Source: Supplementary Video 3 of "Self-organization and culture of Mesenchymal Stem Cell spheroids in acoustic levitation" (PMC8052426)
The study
The authors build a small transparent PDMS chip with a 2 MHz ultrasonic transducer on one side of a fluid cavity and a glass reflector on the other. The standing sound wave holds suspended cells without contact at several pressure nodes stacked along the cavity axis. They use it to culture human mesenchymal stem cells (MSCs) from adipose tissue.

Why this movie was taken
It is a time-lapse of MSCs kept in levitation for about a day. Cells were injected at 1.5 million per mL; the chip was in an incubator, with medium perfused at 20 µL/h. A USB digital microscope films from the side, in a single panel; no fluorescent marker is described for this imaging. The pale objects stacked vertically are cells gathered at successive nodes. The printed clock runs from 00h00m to 24h15m; scale bar 1 mm. The file has no detailed caption, and which of the two chip designs was used is not stated.

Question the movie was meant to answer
How do the cell aggregates at the different nodes behave during a day of levitation, and do their size, shape or position change?

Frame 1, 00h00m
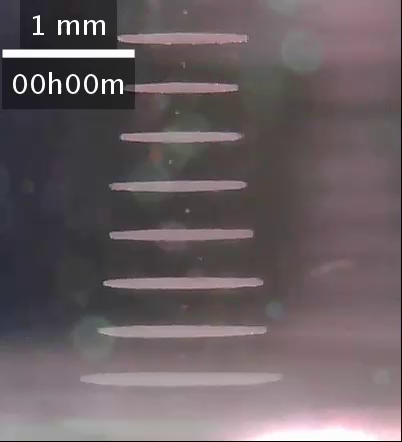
Adipose-derived human MSCs, normally anchorage-dependent, are being held here with no surface to grip. Being denser and less compressible than the medium, the cells are driven by acoustic radiation force to the pressure nodes, while weaker lateral forces gather them toward the axis. At time zero they have already collected into eight separate, flat layers seen edge-on, about 0.37 mm apart, which matches the half-wavelength expected at 2 MHz in medium. The layers span roughly 0.9 to 1.5 mm, widest at the bottom node, probably because more cells were captured there or lateral trapping is weaker. Their thickness of about 80 µm suggests a few cells' depth, though individual cells are not resolved. Tiny specks sit midway between layers, near the pressure antinodes, where lipid-rich or other highly compressible particles would collect; their identity is a guess.

The sheet shape at this point reflects the sound field more than the tissue: the cells are packed together, but contact does not show that they have bonded. In other MSC suspension cultures, cadherin and integrin adhesion followed by actomyosin contraction rounds loose aggregates into spheroids. The test is whether these cells, perfused with medium for a day, stay as sheets, disperse, or pull themselves into compact, self-supporting tissue while still levitated.

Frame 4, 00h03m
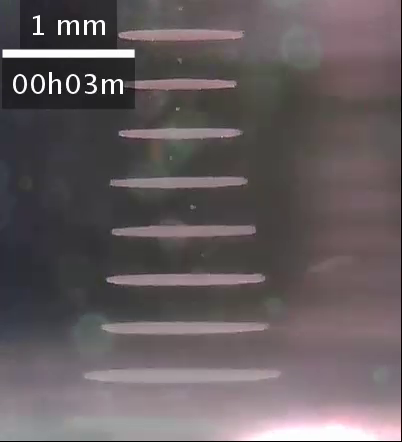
The MSC layers remain held by sound, with little sign yet of the cells remodelling them. Over these three minutes all eight stay flat and evenly spaced. Their common axial shift of about 25 µm is matched by features outside the layers, so it is probably a small movement of the chip or camera rather than migration of cells or nodes. The fifth to seventh layers also slide about 20 µm sideways, which the upper layers and the background do not, and the speck just above the fifth moves about 40 µm the same way. A brief flow or a settling lateral force could carry them, because sound holds cells less firmly across the axis than along it.

The bottom layer narrows by roughly 2% and the top one by a similar amount, while the middle layers hardly change. At this scale, cells settling into closer packing, or a layer turning slightly, explains it as well as active contraction would. In other MSC cultures, pulling an aggregate together usually takes hours, because cadherin junctions must first mature and couple to actomyosin. Early adhesion may have begun, but these outlines cannot show it. Most of the specks stay between their layers, so the trapping pattern is still intact.

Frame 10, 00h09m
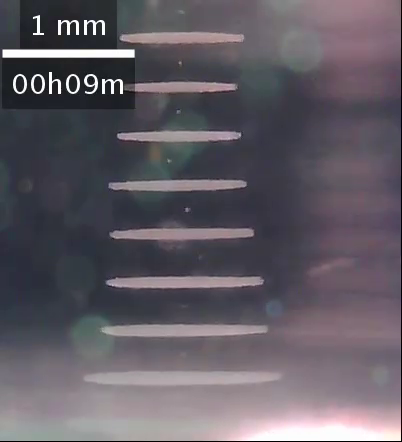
The MSC sheets have not visibly remodelled in these six minutes: all eight keep their width within about 1.5%, their thickness and their spacing. The bottom sheet is about 1% narrower again, at the limit of measurement, which would suit cells still settling into closer packing. Cells may be forming their first cadherin or integrin contacts, but the sound field alone could still account for these shapes.

The whole stack sinks together by about 20 µm with its spacing intact, and features outside the sheets sink by most of that distance. A small chip or camera movement therefore explains it better than a shift of the nodes or the release of individual sheets.

Between the fourth and fifth sheets, the speck that had moved outward slides roughly 35 µm back toward the axis, mostly in the first three minutes, while others barely move. Weak lateral radiation force, or the end of a brief flow, could return it. Faint specks below the two sheets above the bottom one may only be clearer against the darker background, so they are not firm evidence of newly captured material.

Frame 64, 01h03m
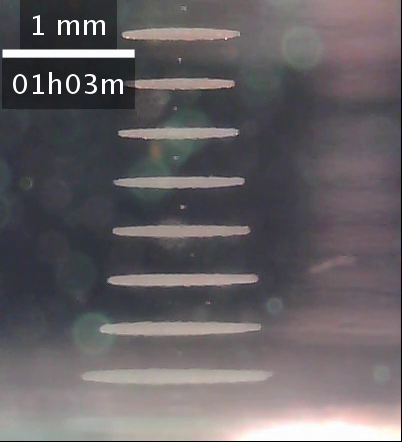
The MSC sheets have begun a slow in-plane compaction while the acoustic trap still sets their shape. Over 54 minutes the seven sheets whose both ends are visible narrow by about 2–5%, and all eight remain flat at their nodes. The fourth from the top shortens steadily, whereas the third narrows early and then holds. The bottom sheet's narrowing continues a trend that was already just detectable in the first minutes, so the cells have probably been packing together from the start.

The sheets also look slightly thicker, and no visible cells leave their rims, so repacking fits better than cell loss, though the thickness gain is close to the resolution limit. Acoustic and secondary radiation forces could nudge cells into gaps while new cadherin contacts hold them there; actomyosin contraction may be starting but is not demonstrated. The bumpier surfaces may be cells shifting position, or just sharper focus.

Between the third and fourth sheets, the off-axis speck has moved about 50 µm toward its neighbours' line, consistent with persistent lateral trapping.

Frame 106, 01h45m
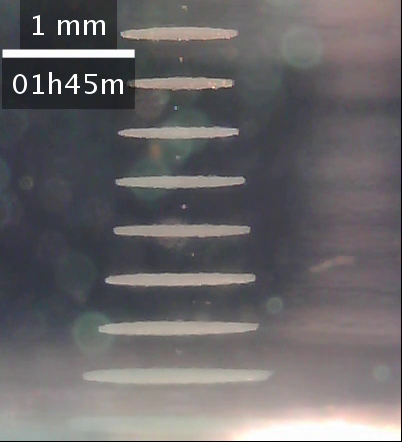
The MSC sheets have almost stopped narrowing. Over these 42 minutes the seven whose both ends are visible lose about 1% or less, and the third is unchanged, so the early narrowing now looks more like cells packing until they met resistance than like contraction already under way. It does not rule out contraction later, since cadherin junctions are probably still maturing, but the sound field still sets the flat shape.

The sixth and seventh sheets do drift within their nodes, by about 15–20 µm the same way, while background features and the third to fifth sheets stay put to within a few micrometres. Both ends move together, so each sheet travels nearly as a unit. Weak flow or local changes in the lateral force could do this; cell–cell adhesion would help but is not required.

The upper sheets' faces look more uneven, with small bumps that could be cells rounding or shifting at the surface, though lighting contributes. No sheet visibly sheds cells.

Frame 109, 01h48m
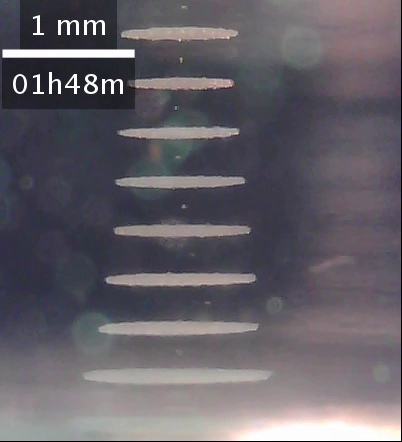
The MSC sheets are in a quiet holding phase: over these three minutes all eight keep their width, thickness and spacing to within measurement error. Radiation force and resistance from the packed cells appear close to balance. Any change in cadherin contacts or cortical tension would be too slow or too small to alter the outlines in so short a time, so this says nothing against contraction later.

The sideways drift of individual sheets has not measurably continued, which fits an intermittent or very slow disturbance within a stable trap.

Small bumps and bright points on the upper sheets look different again, but the lighting has changed too. This weakens my earlier suggestion that they show cells rounding or shifting at the surface. Most specks between the sheets stay in place; one faint speck between the sixth and seventh is no longer clear, and whether it moved or merely lost contrast cannot be told. No sheet visibly sheds cells.

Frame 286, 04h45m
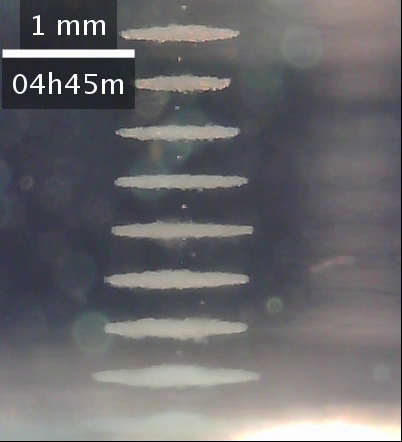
The MSC sheets are beginning to remodel into thicker, lens-shaped aggregates while still levitated, so the earlier near-halt was a pause rather than a packing limit. The bottom sheet narrows by about 12% from roughly 2h48m onward, and its centre thickens from about 115 to 165 µm. The seventh and sixth follow late, losing about 10% and 6%, mostly after 4h; the second also visibly shortens.

Cells therefore move inward and pile out of the plane, against the radiation force that flattens them. This timing fits cadherin junctions maturing until actomyosin tension can pull the layer together, although neither is visible and a weakening trap could contribute.

The first and third to fifth sheets first spread by about 4–6%, peaking between 3h and 4h15m, and then begin to shrink, so they end only 1–4% wider, yet thicker and rougher. The sixth and seventh spread by about 3% before they contract. Cells may rearrange or protrude before contraction takes over; such swelling within three hours is unlikely to be proliferation. Node spacing holds, so axial trapping persists.

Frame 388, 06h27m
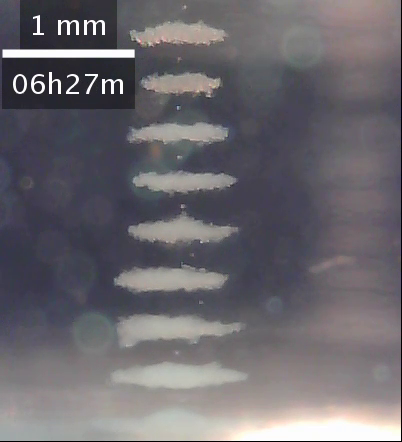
All eight MSC sheets are now contracting, even the first and third to fifth, which had been slightly widening; cell rearrangement before contraction therefore remains plausible for those sheets. Most narrow by 15–22%, steadily and from both ends, while the seventh loses about 11%. The fourth thickens from roughly 120 to 165 µm, so many of its cells are probably being stacked out of the plane, but a disc of constant volume would have thickened to nearly 190 µm. Its tissue is probably also packing more tightly and losing fluid, unless its unseen depth shrinks less or some cells are lost. The nodes keep their spacing and the specks stay trapped, which weakens my trap-failure alternative. Cadherin-linked cells pulling with actomyosin is the likeliest motor, though neither is visible.

The pull is uneven. The fifth sheet heaps into a central peak, and a thin flap lifts off the sixth, both out of the nodal plane that the sound favours. The seventh shortens quickly until about 5h36m, then one end extends again as a thin tail while the other becomes blunt and lobed; folding, or rotation of an irregular sheet, could explain this.

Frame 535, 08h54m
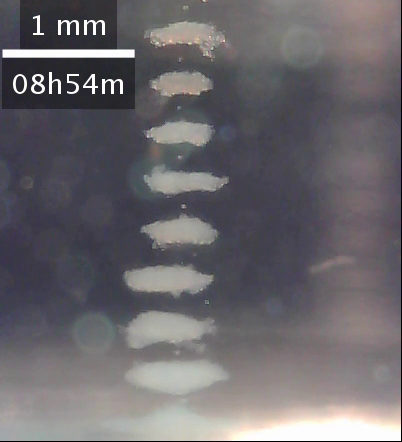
The MSCs are still pulling their sheets into thicker aggregates, and the flaps and tails suggest that the cells now move as a cohesive tissue. All eight narrow further, by roughly 16–33%. The third and fifth shorten most and the first least, while node spacing and the trapped specks hold, so a failing trap remains unlikely. The bottom aggregate becomes a smooth lens, thickening from about 200 to 250 µm.

Contraction stays uneven and bends the tissue. The first bows into an arch by about 7h30m, both ends drooping out of the node, and then flattens again; unequal tension on its two faces would do this. The third arches too, draws in its lower lobe, and by about 8h06m its other end briefly turns up; folding or rotation fits. The sixth's flap disappears, the fifth's peak flattens into a broader mass, and the seventh's tail retracts, as expected if cell–cell adhesion and actomyosin tension reduce exposed surface. The fourth heaps up at one end late on.

All eight thicken less than simple stacking predicts: if their footprints are circular, each loses a quarter to a half of its volume here. Tighter packing with fluid expelled is likely. A ragged lobe on the first and a small clump beneath the seventh may be poorly bound cells, so some loss is possible.

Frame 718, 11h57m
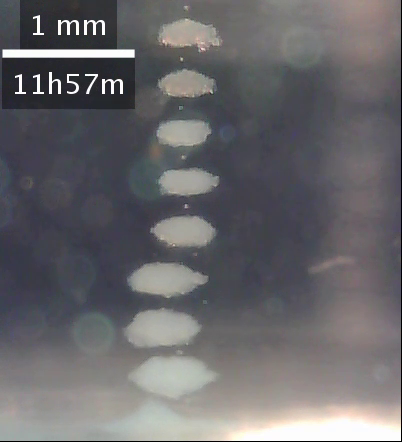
The MSCs have turned their uneven sheets into smoother, compact lenses, as expected when cell–cell adhesion and cortical tension act on a cohesive tissue. All eight narrow further, by roughly 8% in the second to 28% in the fourth, and most are now about twice as wide as they are thick. The fourth's end heap merges into its body while its long end retracts, largely before 10h57m; its width then nearly stalls. The second first stretches a ragged end outward, until about 9h54m, then draws it in, so protrusion, or a flap turning into view, is reversible.

The bottom lens thickens from about 255 to 315 µm, somewhat less than its 15% narrowing would give at constant volume. The third thickens too little for its narrowing of about 18%. Fluid loss and tighter packing are therefore still likely, though a non-circular footprint could mislead.

The clump beneath the seventh joins its underside by about 10h30m, and the first's lobe is pulled closer; reincorporation fits better than shedding, but unseen loss is possible. Stable nodes and trapped specks show that the sound still holds the tissue, while the cells increasingly set its shape.

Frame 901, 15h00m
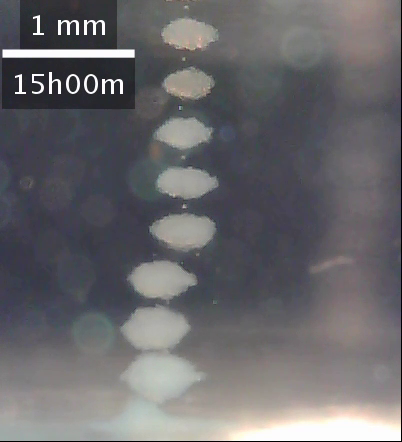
The MSC aggregates are rounding toward spheroids while levitated, now thickening even where they no longer narrow. All eight become thicker, the bottom one from about 315 to 375 µm, and width-to-thickness ratios fall to roughly 1.5–2. The outer five narrow by 6–14%. The fourth and fifth barely change width and the third widens by about 7%, so their unseen depth is probably shrinking, or they are rotating; swelling or growth is less likely but not excluded. The fourth extends a pointed end until about 13h, then draws it in, as contractile tissue would.

As they thicken, the sixth, seventh and bottom aggregates nearly fill the gaps between nodes. Small strands bridge those gaps by about 14h. Below the seventh, the bridge forms where a trapped speck has sat all along, so it may include that particle as well as cells or matrix; overlap in depth could also mimic contact. The bottom aggregate's lower face meanwhile meets a pale shape that mirrors it, probably its reflection in the glass. It sits in the node nearest the reflector, so it may have grown across that quarter-wavelength gap and may no longer be wholly free of a surface.

From about 13h the bottom aggregate drifts about 90 µm sideways, the seventh about 45 and the sixth about 35, while a nearby speck moves about 75 µm the opposite way. That suggests lateral forces changed locally rather than simple common flow. Node spacing holds.

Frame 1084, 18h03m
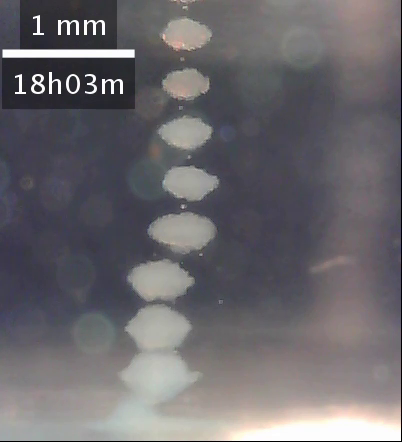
The MSC aggregates are nearing compact, near-spheroidal shapes, and remodelling has slowed. Cell–cell adhesion and contractile tension probably still round them, now against stiffer, denser tissue and the flattening sound field. The first narrows by about 11%, mostly by 16h33m, and the second to fourth by 7–9%; the third's long end retracts early, the fourth's later. The sixth to bottom change by only 1–4%, and the fifth is about 3% wider yet thicker. Width-to-thickness ratios fall to about 1.4–1.7.

Because the first loses width with almost no thickening, tighter packing or rotation is likelier than simple stacking. The fifth's opposite trend could likewise be rotation, so growth need not be invoked.

The bridge between the seventh and bottom aggregates broadens from a narrow strand to a wide interface, perhaps early adhesion across nodes. Their outlines remain distinct, and overlap in depth is still possible. The bottom aggregate also stays against its probable reflection, so contact with the glass could be helping to hold it. Their earlier sideways drift has largely stopped. Node spacing holds, so the aggregates above remain levitated at separate nodes.

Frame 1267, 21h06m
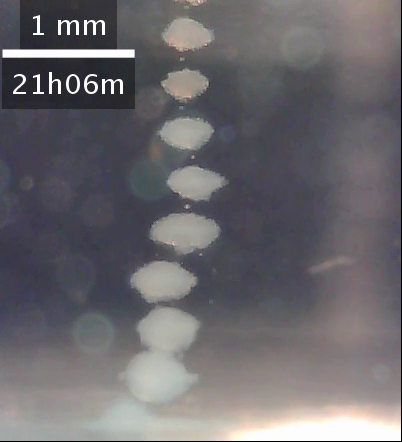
The MSC aggregates have reached a near-plateau: contractile and adhesive tension in densely packed tissue is probably close to balance with cell resistance and the flattening sound field. Thickness changes little in any of them, and widths of the first, second, third, fifth and sixth stay within about 4%, so there is no sign of growth.

Local remodelling continues. The fourth drifts slowly sideways, then after about 20h06m its pointed end lengthens, widening it by roughly 5–10%; protrusion or rotation of an asymmetric body fits. The seventh narrows by about 6–7%, and the bottom aggregate's body becomes rounder, leaving small points at its rim.

The seventh shifts about 75 µm toward the axis of the upper column, mostly by 20h06m, so its drift had only paused. A nearby speck moves about 70 µm the opposite way, again suggesting local lateral forces. Because the bottom aggregate does not follow as a unit, their interface looks compliant or only overlapped in depth, weakening my suggestion of firm adhesion. Contact with the glass could also hold the bottom one back. Node spacing holds.

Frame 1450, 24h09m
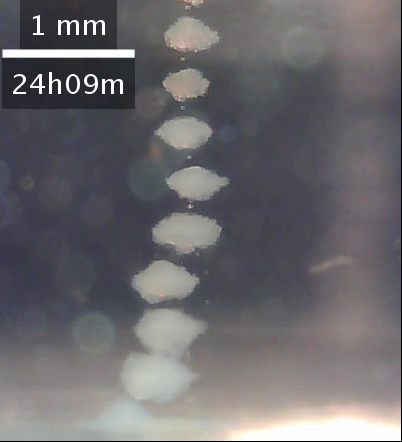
The MSC aggregates largely hold their compact form after a day in levitation, with adhesive and contractile tension probably near balance with cell resistance and the sound field. The second, third, fifth and sixth keep their widths within about 3%. Width-to-thickness ratios stay around 1.4–1.8, so these are flattened, irregular spheroids rather than spheres.

The lower pair still remodels. From about 22h06m the seventh gradually extends a pointed end, widening by roughly 10–15% without thickening. Tissue protrusion, a ridge turning into view, or pull from the bottom aggregate could explain this better than growth. The bottom one loses a rim point and becomes blunt and lobed on that side, so its rounding was not a stable endpoint. Their broad interface persists, but fusion remains unproven. The fourth keeps its point, now narrower, and measures a few percent wider, while the first widens about 7%, again possibly rotation.

The third and fifth drift about 15 µm in opposite directions, each with a neighbouring speck, suggesting local forces or flow. Node spacing holds, and no clear shedding appears.

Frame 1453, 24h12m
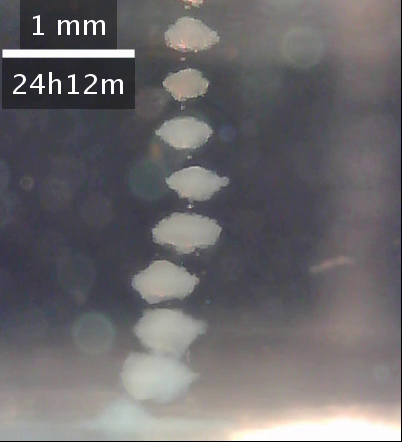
The MSC aggregates are effectively at rest over these three minutes: all eight keep their width, thickness and node spacing within measurement error. The seventh's pointed end and the bottom aggregate's blunt, lobed side also persist, so the late remodelling of that pair is too slow to register here. This stillness cannot tell whether their contractile activity has ended. The upper aggregates, which touch nothing visible, are evidently still held by the trap; the lower pair could also be steadied by contact with each other and with the glass.

Over the full day, sheets 0.9–1.5 mm across have become bodies about 0.35–0.6 mm wide and 0.24–0.4 mm thick. Because they thickened against the flattening sound field while staying at their nodes, active, adhesion-based compaction remains the best explanation, with cadherins and actomyosin the probable but unseen machinery. Their persistent points and flattened form suggest that the field and uneven tissue still limit full rounding. Outlines alone cannot establish viability, growth, or whether the touching lower pair has fused.

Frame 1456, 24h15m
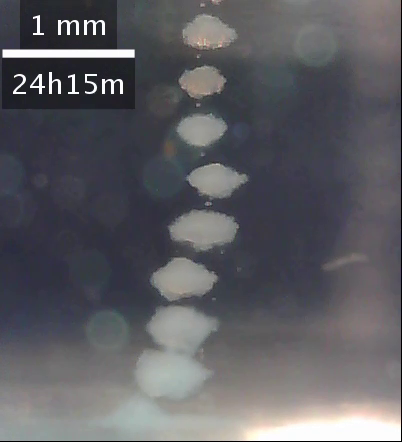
The MSC aggregates keep their compact bodies, but a sudden mechanical disturbance probably shifts them. The whole scene jumps sideways by about 100 µm, mostly from chip or camera movement. Against background features, the upper six aggregates move a further 20–50 µm the same way, the fourth most, whereas the seventh and bottom stay put within about 7 µm. Brief flow or a change in lateral acoustic force could shift freely levitated bodies like this, though parallax may contribute. Node spacing holds, so axial trapping survives.

The third aggregate narrows by about 13%, losing its pointed end without thickening. Three minutes is very fast for contraction, when this tissue took hours to compact, so rotation of a rigid, asymmetric body is likelier. Earlier width changes of this size may therefore reflect orientation too.

The lower pair's failure to move with the others suggests that something holds it to the chip. The bottom aggregate still lies against its probable reflection, so contact with the glass, passed to the seventh through adhesion between the two, would explain this; local forces could also differ there. The fourth keeps its point, and no aggregate breaks apart, as expected of cohesive tissue.

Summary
The standing sound wave held MSCs without a surface at separate pressure nodes, first as eight flat, edge-on sheets 0.9–1.5 mm wide (00h00m); Supplementary Video 5, a wider crop of this run, shows a ninth above. The sheets narrowed a few percent by 01h03m, then paused, and several spread slightly. From about 2h48m the bottom sheet contracted and thickened. The others followed, and all eight were contracting by 6h27m, heaping unevenly, arching, and forming flaps and tails. By 11h57m they were lenses; by 18h03m they were compact, flattened spheroids and change was slow. They then largely held this form, about 0.35–0.6 mm wide and 0.24–0.4 mm thick. Since node spacing stayed fixed while cells piled up against the flattening field, the likeliest motor is the tissue itself. Spheroid formation in mammary epithelial and carcinoma lines needs an intact actin cytoskeleton (PMC6361217), and human MSCs in an acoustic bioreactor form spheroids within 12 h (PMC10197840), but no molecule is visible here. The sound supplied the starting shape and support, and the cells increasingly set the final shape. A sudden disturbance at 24h15m did not break them apart.

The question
The movie answers this clearly for shape, for width and for position along the axis. All eight aggregates stayed at their nodes and changed from sheets into compact bodies, losing roughly 50–65% of their width and becoming three to nearly four times thicker (compare 00h00m, 01h45m, 08h54m and 18h03m). Sideways position was less fixed: by 18h03m the lower three had moved about 180 µm off the original axis. The bottom one had by then grown down to its probable reflection, so it may have touched the glass and not been purely levitated. The movie answers true volume only partly, because depth is unseen and rotation can mimic a width change, as probably happened at 24h15m. It does not show viability, proliferation, adhesion molecules or whether contraction needs cell activity. A matched run with non-adhesive or inert particles would help separate that from the sound.

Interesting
First, the MSCs waited hours before contracting, and the bottom, widest sheet began first. The lag is not fixed: in Supplementary Video 2, a similar run, sheets narrowed by about a quarter in 1h35m and by nearly half or more by 2h25m. Junction maturation, cell state or cell number per sheet could set it. I am confident of the lag but not the cause. Myosin inhibition with blebbistatin, calcium removal, and sheets of controlled size would test this.

Second, apparent volume, if footprints are circular, falls by about 40–60% in all eight between 01h45m and 24h09m, mostly between 4h45m and 12h, while they narrow. Thin sheets are hard to measure, so the amount is uncertain. This could mean fluid expulsion and tighter packing, or cell loss; compact endometrial MSC spheroids do have a lower water content (PMC9953635). A second view, cell counts and nuclear staining of sections would distinguish these.

Third, the lower two aggregates grew thick enough to meet, with a broad interface by 18h03m, and at 24h15m both stayed with the chip while the six above shifted. They may adhere to each other, with the bottom one anchored on the glass. Neighbours also come to touch in Supplementary Video 2. Overlap in depth is possible, so confidence is low. Labelling each with a different dye, then switching off the sound, would test this.

